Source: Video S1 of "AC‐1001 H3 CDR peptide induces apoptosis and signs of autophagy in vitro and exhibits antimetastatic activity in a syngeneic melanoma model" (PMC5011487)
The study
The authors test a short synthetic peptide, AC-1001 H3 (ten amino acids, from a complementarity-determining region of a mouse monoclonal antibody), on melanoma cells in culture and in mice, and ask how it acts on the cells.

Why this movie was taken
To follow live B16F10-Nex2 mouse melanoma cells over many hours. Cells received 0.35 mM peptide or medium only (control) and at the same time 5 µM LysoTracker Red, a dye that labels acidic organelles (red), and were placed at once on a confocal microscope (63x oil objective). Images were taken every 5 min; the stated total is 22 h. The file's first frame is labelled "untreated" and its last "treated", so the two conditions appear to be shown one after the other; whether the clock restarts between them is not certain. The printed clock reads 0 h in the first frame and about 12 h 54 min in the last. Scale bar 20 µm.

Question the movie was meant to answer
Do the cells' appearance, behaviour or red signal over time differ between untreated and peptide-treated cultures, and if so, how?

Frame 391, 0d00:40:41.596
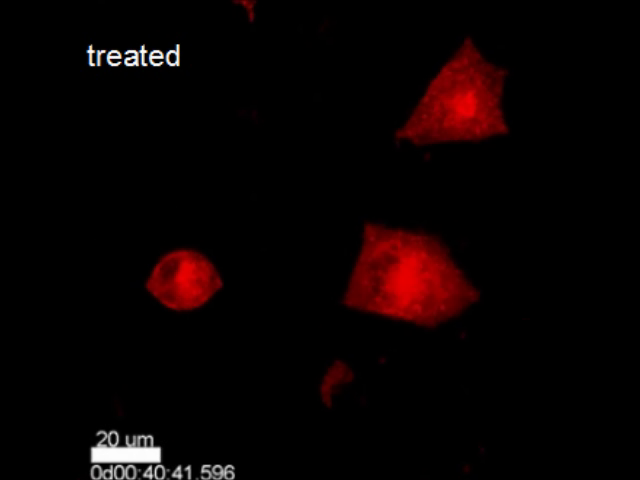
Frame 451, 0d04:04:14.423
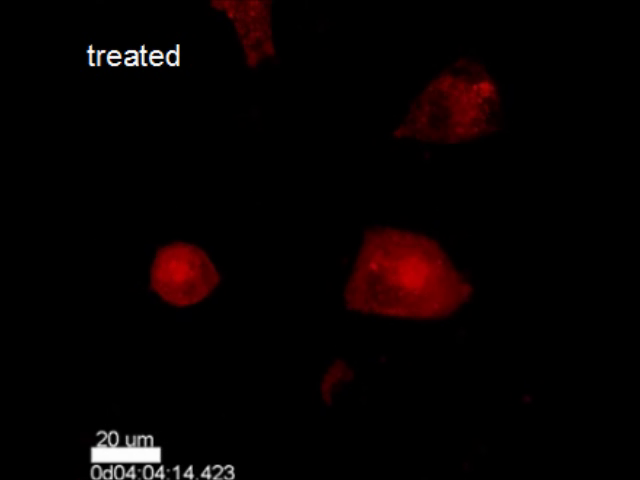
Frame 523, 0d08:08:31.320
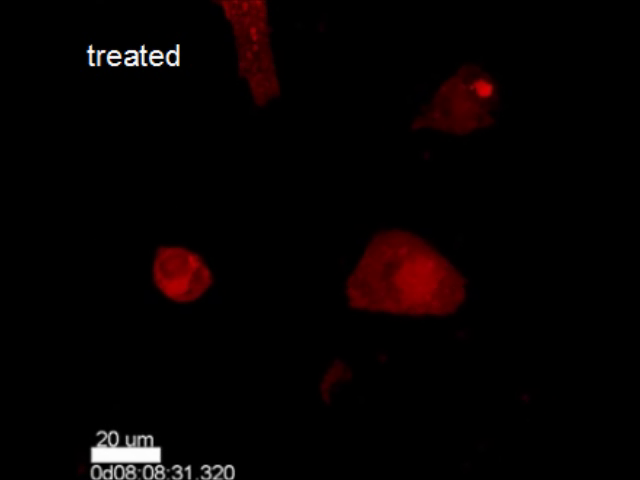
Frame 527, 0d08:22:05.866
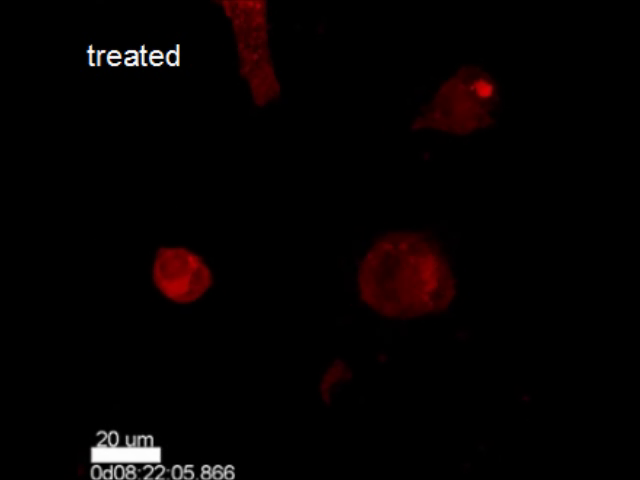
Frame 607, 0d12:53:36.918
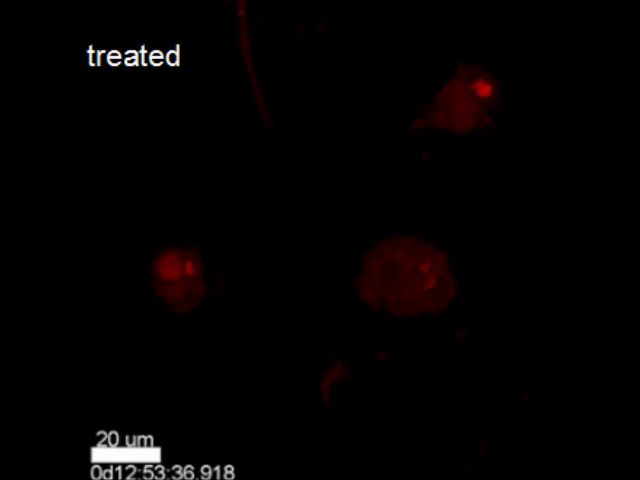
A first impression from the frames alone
Failure is switch-like and unsynchronised: each cell loses dye in one imaging step after hours of slow change. Seen: the uppermost cell loses about 40% of its LysoTracker near 4 h, the largest about 43% near 8 h 20 min, and the small cell dims by some 15% as it swells near 12 h 26 min. At each step the other cells barely change. Known: a fall in one cell only cannot be field-wide bleaching or lamp drift. Inference: the peptide may start slow damage that ends in a threshold event, such as membrane permeabilisation or collapse of proton gradients, with a latency that differs between cells. Steps of about 13.5 min cannot show which fails first. Only three cells were followed, and their 4 h spacing may be chance.

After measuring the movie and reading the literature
Treated cells abruptly dim at different times
Three of three whole peptide-treated melanoma cells in one field each dimmed abruptly and lastingly while changing shape, at about 4, 8.4 and 12.4 hours, most likely ordinary unsynchronised cell death, and the paper already plots what is probably one of these drops without discussing it.

The cause of these events cannot be tested here: the file has one treated field, no membrane-integrity or potential probe, no z-stack and no scrambled-peptide movie. What follows is about three cells.

All three whole treated cells dim abruptly, each at its own time. After removing repeated frames, median brightness within the cell falls in one 13.57-min step by 38% at 4.07 h (upper), 35% at 8.37 h (large) and 40% at 12.44 h (small), and stays down; the worst step in an untreated cell is 11% and in debris 6%. Neighbours and debris hold steady at each event, excluding lamp or stage drift. Each event comes with a change of form.

The first reader's wording needs narrowing. Total signal drops strongly in 2 of 3 cells only; the small cell loses 13% while swelling, less than an untreated cell's own worst step of 19%. The fall begins one step earlier in the larger two, and the large cell had brightened 17% in one step at 5.88 h, so the lead-up is not simply slow decline. Nor is a large fall peculiar to treatment: an untreated cell entering division lost 58% in two steps, then recovered. What sets the treated cells apart is that they do not recover.

Failure of the plasma membrane during cell death is my best guess, about 50%. The paper's Annexin V/PI result, lowered viability and mention of secondary necrosis favour it. Cleaved caspase-3 appears only at 16 h, which counts against late apoptosis at 4 and 8 h. Loss of membrane potential in a still-sealed cell is a serious rival: the TMRE histogram is two-peaked, and the brightest structures dim in all three cells. A focal change remains possible, because edges soften at the step.

The paper already holds much of this. Fig 7D plots five treated cells; T1 has a near-vertical fall that by eye matches the large cell, while T4 and T5 decline gradually, so abrupt failure is not a rule. Fig 10 prints the large cell on both sides of its step. The text mentions neither abruptness nor timing. Abrupt loss of fluorescent sensors on membrane collapse is described in apoptotic HeLa cells (PMC7556867). What is left as new is a description of unsynchronised timing in three cells: real, but ordinary.

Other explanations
(a) Abrupt loss of mitochondrial or plasma-membrane potential, or of acidity, with the membrane still sealed: about 25%. For: the stain is a cationic weak base at 5 µM, largely diffuse here (inference); the paper's TMRE histogram is two-peaked with peptide and nearly one-peaked with control or scrambled peptide (Fig 5B), as expected if single cells switch; the brightest structures dim at the step in all three cells. Against: small-puncta signal rises in the large cell and the upper cell's clump brightens afterwards, against complete loss of acidity.
(b) Shape or focal-plane change, dye retained: about 15%. For: untreated mitosis gives a reversible 58% fall; absolute edge gradient fell in all three cells at the step (16.2 to 11.8, 12.2 to 9.2, 13.2 to 11.0), so sharper focus cannot be claimed; it recovers only in the upper cell. Against: the fall is lasting, median falls 35-40% while the dividing cell's median rose (30 to 43) as it rounded, and debris is unchanged. A lasting lift out of the plane is not excluded.
(c) Light plus dye toxicity as sole cause: about 8%. The untreated field with the same dye lived and divided, but it is one field.
(d) Bleaching, lamp or stage drift: excluded for the steps.
(e) Splice or repeated frames: excluded; the clock advances 13.57 min across each step.

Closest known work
Nearest: PMC5011487 (source, opened): same cells; plots one single-cell near-vertical fall (Fig 7D T1) and prints the large cell before and after its step. Left as new: only the written description that 3 of 3 cells in this field fall at different times with a shape change.
PMC7556867 (passages opened): fluorescent biosensors 'abruptly dissipated' from apoptotic HeLa cells when the plasma membrane collapsed. Same: abrupt one-cell signal loss in dying cells. Differs: protein sensor, cell line, trigger; stated in Methods.
PMC5216131 (passages opened): caspase-3-cleaved DFNA5 drives blebbing cells to ballooning secondary necrosis, seen by time-lapse. Differs: macrophages and 293T, no LysoTracker.
PMC4585759 (passages opened): another antibody-derived peptide, C36L1, on B16F10-Nex2 with real-time videos; cells begin dying near 4 h with loss of mitochondrial potential. Differs: measured by field, no single-cell step timing in the passages read.
PMC4207462 (not opened; search abstract only): cell-to-cell variability in TRAIL-induced apoptosis.

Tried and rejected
Field-wide change: rejected. Splice: rejected. Step size as proof of treatment effect: rejected, since untreated mitosis loses 58% reversibly. Small cell's total loss as an outlier: withdrawn against the untreated cell's worst -18.7%. My earlier argument that edges sharpen after the step: withdrawn; absolute gradient falls. My earlier statement that compact bodies persist or brighten in general: narrowed; the brightest pixels dim at the step in 3 of 3. My earlier 70% for secondary necrosis: lowered to 50% after Fig 8A. Digitising Fig 7D: not possible, figures are not in the sandbox. Five searches on single-cell dye loss and death timing and three on the peptide family (14, 20, 28) gave no report of this step beyond the source.

